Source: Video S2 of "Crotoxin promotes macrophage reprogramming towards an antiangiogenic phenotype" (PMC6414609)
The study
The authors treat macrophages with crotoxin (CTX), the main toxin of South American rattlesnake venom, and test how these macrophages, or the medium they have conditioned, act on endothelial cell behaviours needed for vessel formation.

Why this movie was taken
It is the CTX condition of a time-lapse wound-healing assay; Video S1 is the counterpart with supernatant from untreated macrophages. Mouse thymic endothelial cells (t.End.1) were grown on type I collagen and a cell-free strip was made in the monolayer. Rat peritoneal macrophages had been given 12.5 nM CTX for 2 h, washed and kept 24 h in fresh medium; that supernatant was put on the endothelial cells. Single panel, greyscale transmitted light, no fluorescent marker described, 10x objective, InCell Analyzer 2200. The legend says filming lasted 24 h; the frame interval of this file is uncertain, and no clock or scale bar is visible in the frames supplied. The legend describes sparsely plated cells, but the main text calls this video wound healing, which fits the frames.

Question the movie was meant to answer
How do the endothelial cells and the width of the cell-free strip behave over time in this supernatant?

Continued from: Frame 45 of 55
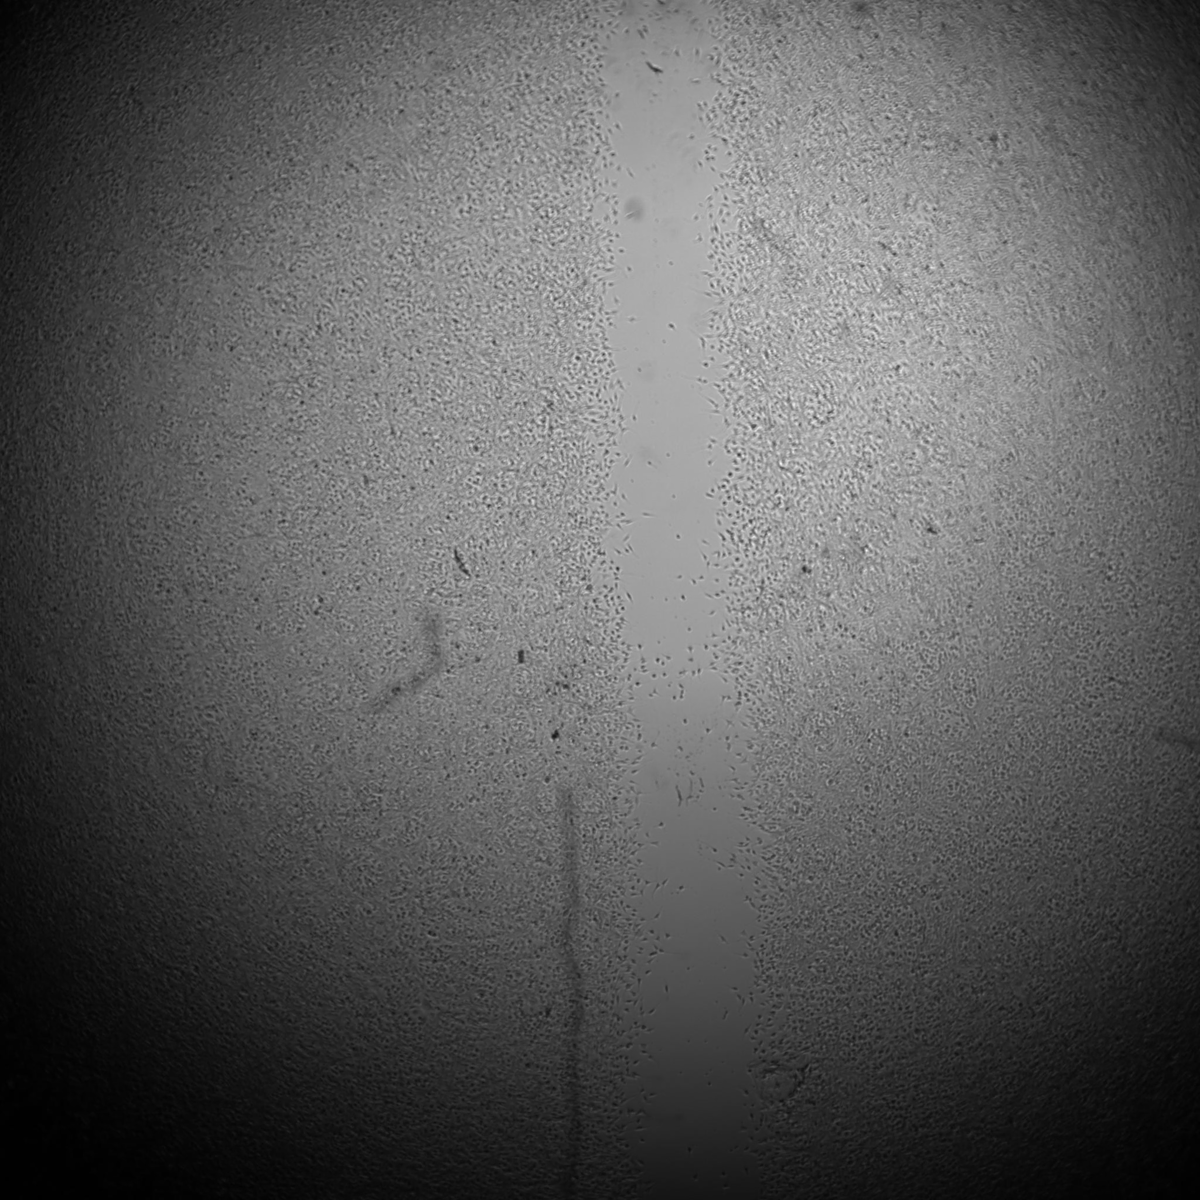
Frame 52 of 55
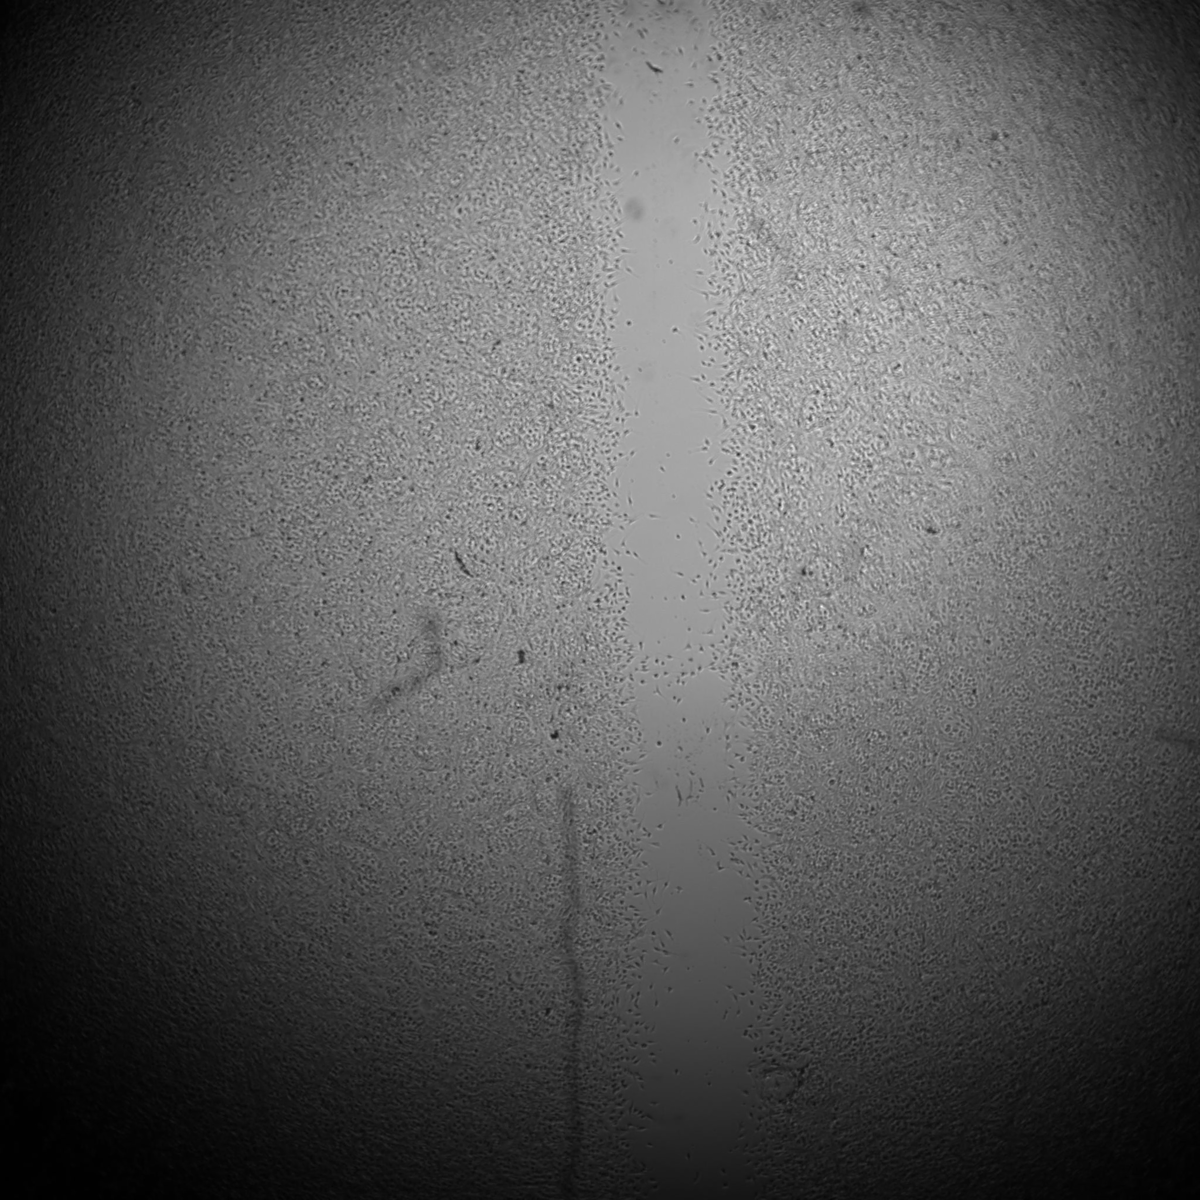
The endothelial edge keeps creeping, but more slowly than in the first half of the file, and several of its cells are dividing. Over these seven frames the strip loses only about 1–3% of its starting width. The slender cell leading one margin has moved about two compact-cell spacings farther in, while most fringe cells move less, so adhesion, contraction and rear release add up in only some cells. Rows several cells deeper stay in place.

At one margin, a spindle-shaped fringe cell rounded up around frame 48 and is now a two-lobed, dumbbell-shaped body, the form of a cell in cytokinesis. Another cell just ahead of that margin, a spindle one frame ago, is now small, dark and round, which probably means it is entering mitosis too; retraction or loosened adhesion could look similar. Division may help fill the fringe, but a rounding cell also pauses its own crawling.

Most bodies deep in the strip barely move, and roughly half of the original width is still open. Edge cells therefore remain both motile and proliferative in this supernatant, while closure stays incomplete.

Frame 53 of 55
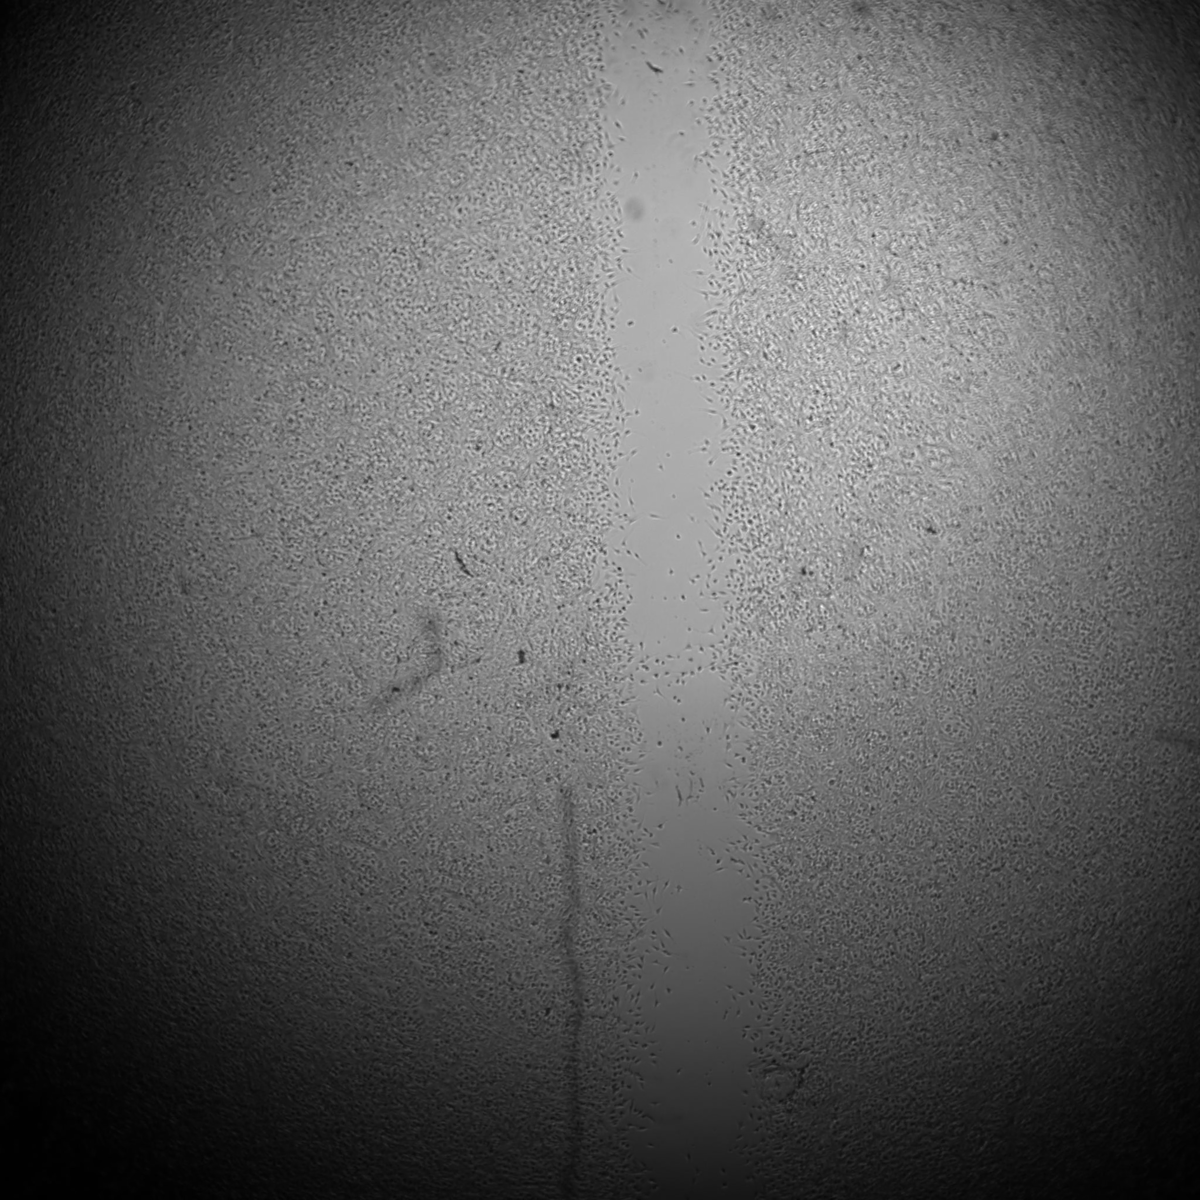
The endothelial fringe is adding cells while the sheet stands nearly still. The dumbbell-shaped cell at one margin has separated into two compact cells a short distance apart, so its division is complete. The rounded cell just ahead of the same margin has become oval, as a cell does when it begins to elongate for division, although this alone would not prove it.

Both margins otherwise keep their outline, the strip narrows by no more than about 1%, and rows behind show no shift. A few fringe cells still remodel individually. The slender detached cell nearer the opposite margin becomes more compact and sits about a cell spacing deeper in the strip, which fits a stretched cell releasing its rear and contracting forward. Most other forward cells change only in tilt or length, and most isolated bodies near the middle hold their positions, so field drift does not explain the difference.

These unsynchronised steps and divisions show that edge cells remain alive and active this late, but give no new evidence that macrophage products restrain them.

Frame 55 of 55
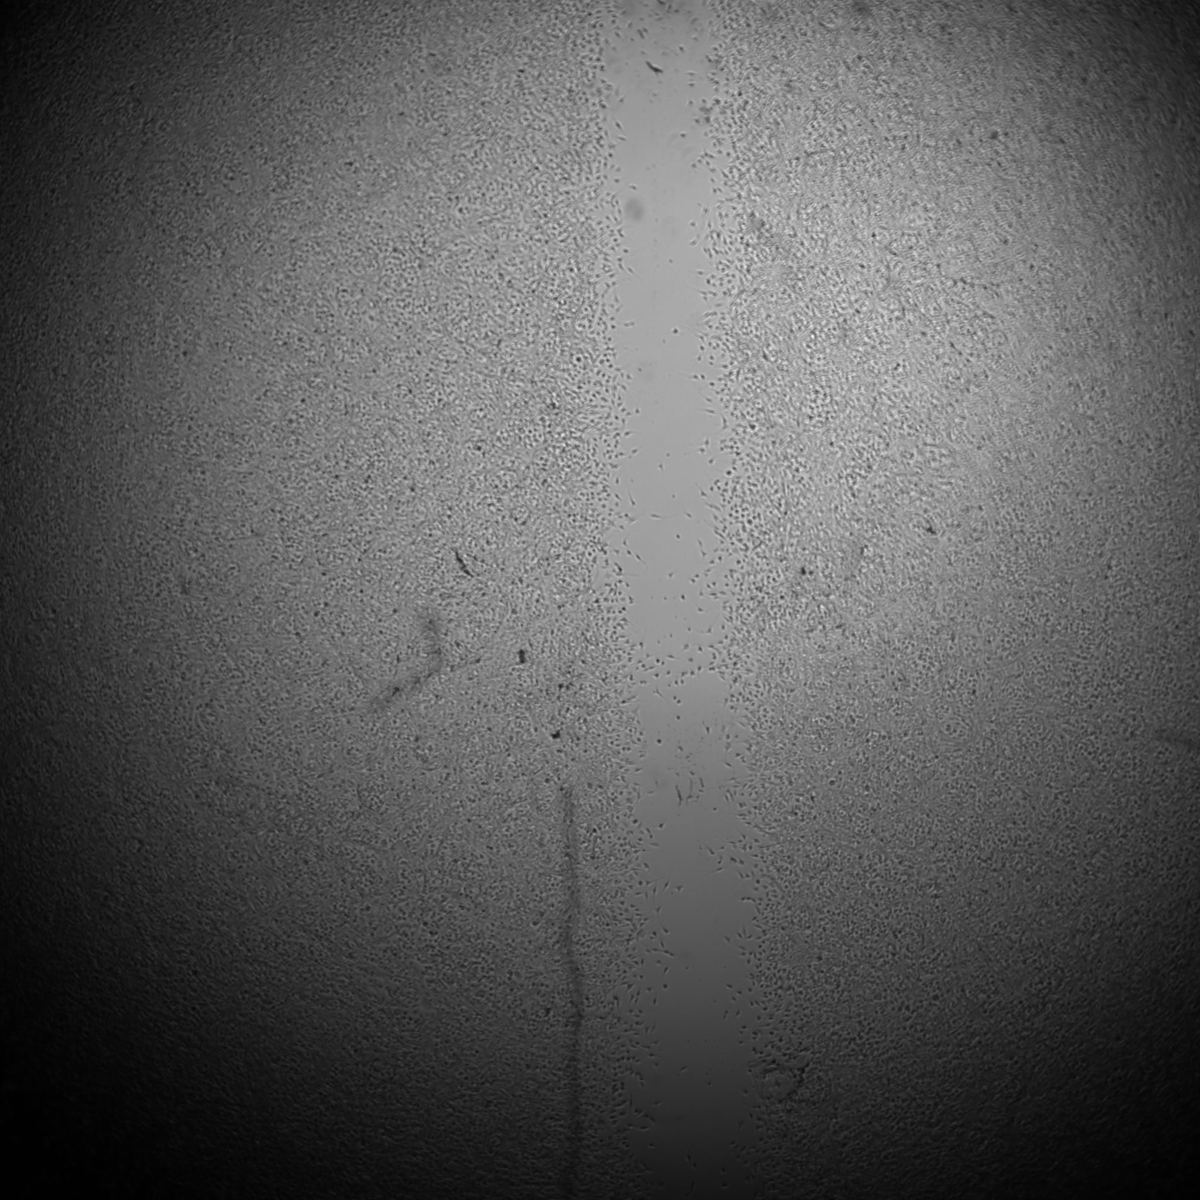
The endothelial sheet ends the movie still open, with no measurable advance over these last two frames, while another fringe cell divides. The cell just ahead of a margin that was round at frame 52 and oval at 53 is now a pale, drawn-out pair of bodies lying end to end at nearly the same place. This is the rounding, elongation and splitting seen earlier, so it has most likely divided and its daughters have begun to spread; the slender link between them suggests they have barely separated.

Across the file, the strip lost roughly 42–51% of its width. Loosely spaced edge cells crawled out and divided, and the outermost rows moved inward by about one cell spacing, while rows several cells deeper stayed in place. The endothelium therefore remained motile and proliferative in this supernatant, but advanced by loosening its edge more than by moving as a sheet. In the counterpart movie with supernatant from untreated macrophages, the edge loosens in the same way but goes farther: its strip narrows by about 54–64% and single cells cross much of it. The difference fits restraint by crotoxin-treated macrophages, but one field per condition cannot establish it.

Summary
Endothelial cells facing bare collagen normally protrude, grip the matrix, pull themselves forward and draw followers along through junctions. No clock is visible; if 55 frames span 24 h, each interval lasts roughly 27 min.

At frame 1 the cells were compact, with straight margins. They flattened within about seven frames (some 3 h), and the strip began to narrow at once: there was no clear lag. It had lost roughly 9–15% of its width by frame 9, 14–20% by frame 15, 26–35% by frame 29 and 40–47% by frame 45. Closure then slowed, ending at about 42–51%. Both sides contributed similarly.

The advance came from the outermost cells. Loose, slender cells crawled onto the collagen, some for several cell spacings, with fine processes ahead of them. The first rows behind moved inward by only about one cell spacing, and rows several cells deeper hardly moved. Division contributed: at least three fringe cells rounded up and split into two, one over frames 39–42, one over frames 48–53 and, most likely, one over frames 52–55. Daughters of the first re-spread within a few frames.

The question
In this supernatant the endothelial cells stay motile and divide, and narrow the strip slowly from both sides, but do not close it. Frames 1, 9, 15, 29, 45 and 55 show this clearly: narrowing starts early, is gradual and fairly symmetrical, and weakens late, and a continuous lane with few cells remains. The front changes from straight to a loose fringe of single cells.

In the counterpart movie with supernatant from untreated macrophages, the same measurements give about 54–64% narrowing, from a slightly narrower strip. The two are similar over roughly the first ten frames, then separate, most clearly between frames 29 and 45; both slow afterwards. By the end, many more single cells lie in the middle of the control strip. The pair therefore fits a partial restraint of migration by crotoxin-treated macrophages. It does not prove it: there is one field per condition, without replicates, and exact speeds need the scale and frame interval. In other work, crotoxin promotes release of lipoxin A4 and 15-epi-lipoxin A4 by macrophages (PMC4844889), a possible mediator, and crotoxin applied directly at 50 nM reduces adhesion and migration of these same cells (PMC8371242), so carried-over toxin would also need excluding.

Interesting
1. The front loosens into separate, slender cells in both supernatants, more extensively in the control. Loosening is therefore probably how these cells migrate, and not a sign of junctions weakened by the crotoxin condition; what differs is how far single cells get. Confidence is moderate. Test with VE-cadherin and actin staining and single-cell tracking in both supernatants, with replicates.

2. Fringe cells divide while the gap is closing. Slower closure could therefore reflect fewer divisions as well as slower crawling. I am confident of the first two divisions, less so of the last, and have not compared division rates. Test with a nuclear marker, division counts and a mitotic blocker in both supernatants.

3. Most isolated bodies in the strip hold position, but one detached cell crawls inward for about five cell spacings, then wanders from about frame 43. Contact with the sheet is thus not needed for movement, though it may help to direct it. Confidence is moderate for the track and low for the cause. Test by comparing speed and persistence of isolated and edge cells, with a viability dye to exclude debris.

4. A small bare patch inside the sheet remains open well past frame 15 and fills only gradually, becoming hard to recognise after about frame 40. Even a short gap closes slowly here, which argues against a fast contractile ring. Confidence is low to moderate, since the patch is single. Test with gaps of defined sizes, live actin imaging and myosin inhibition.

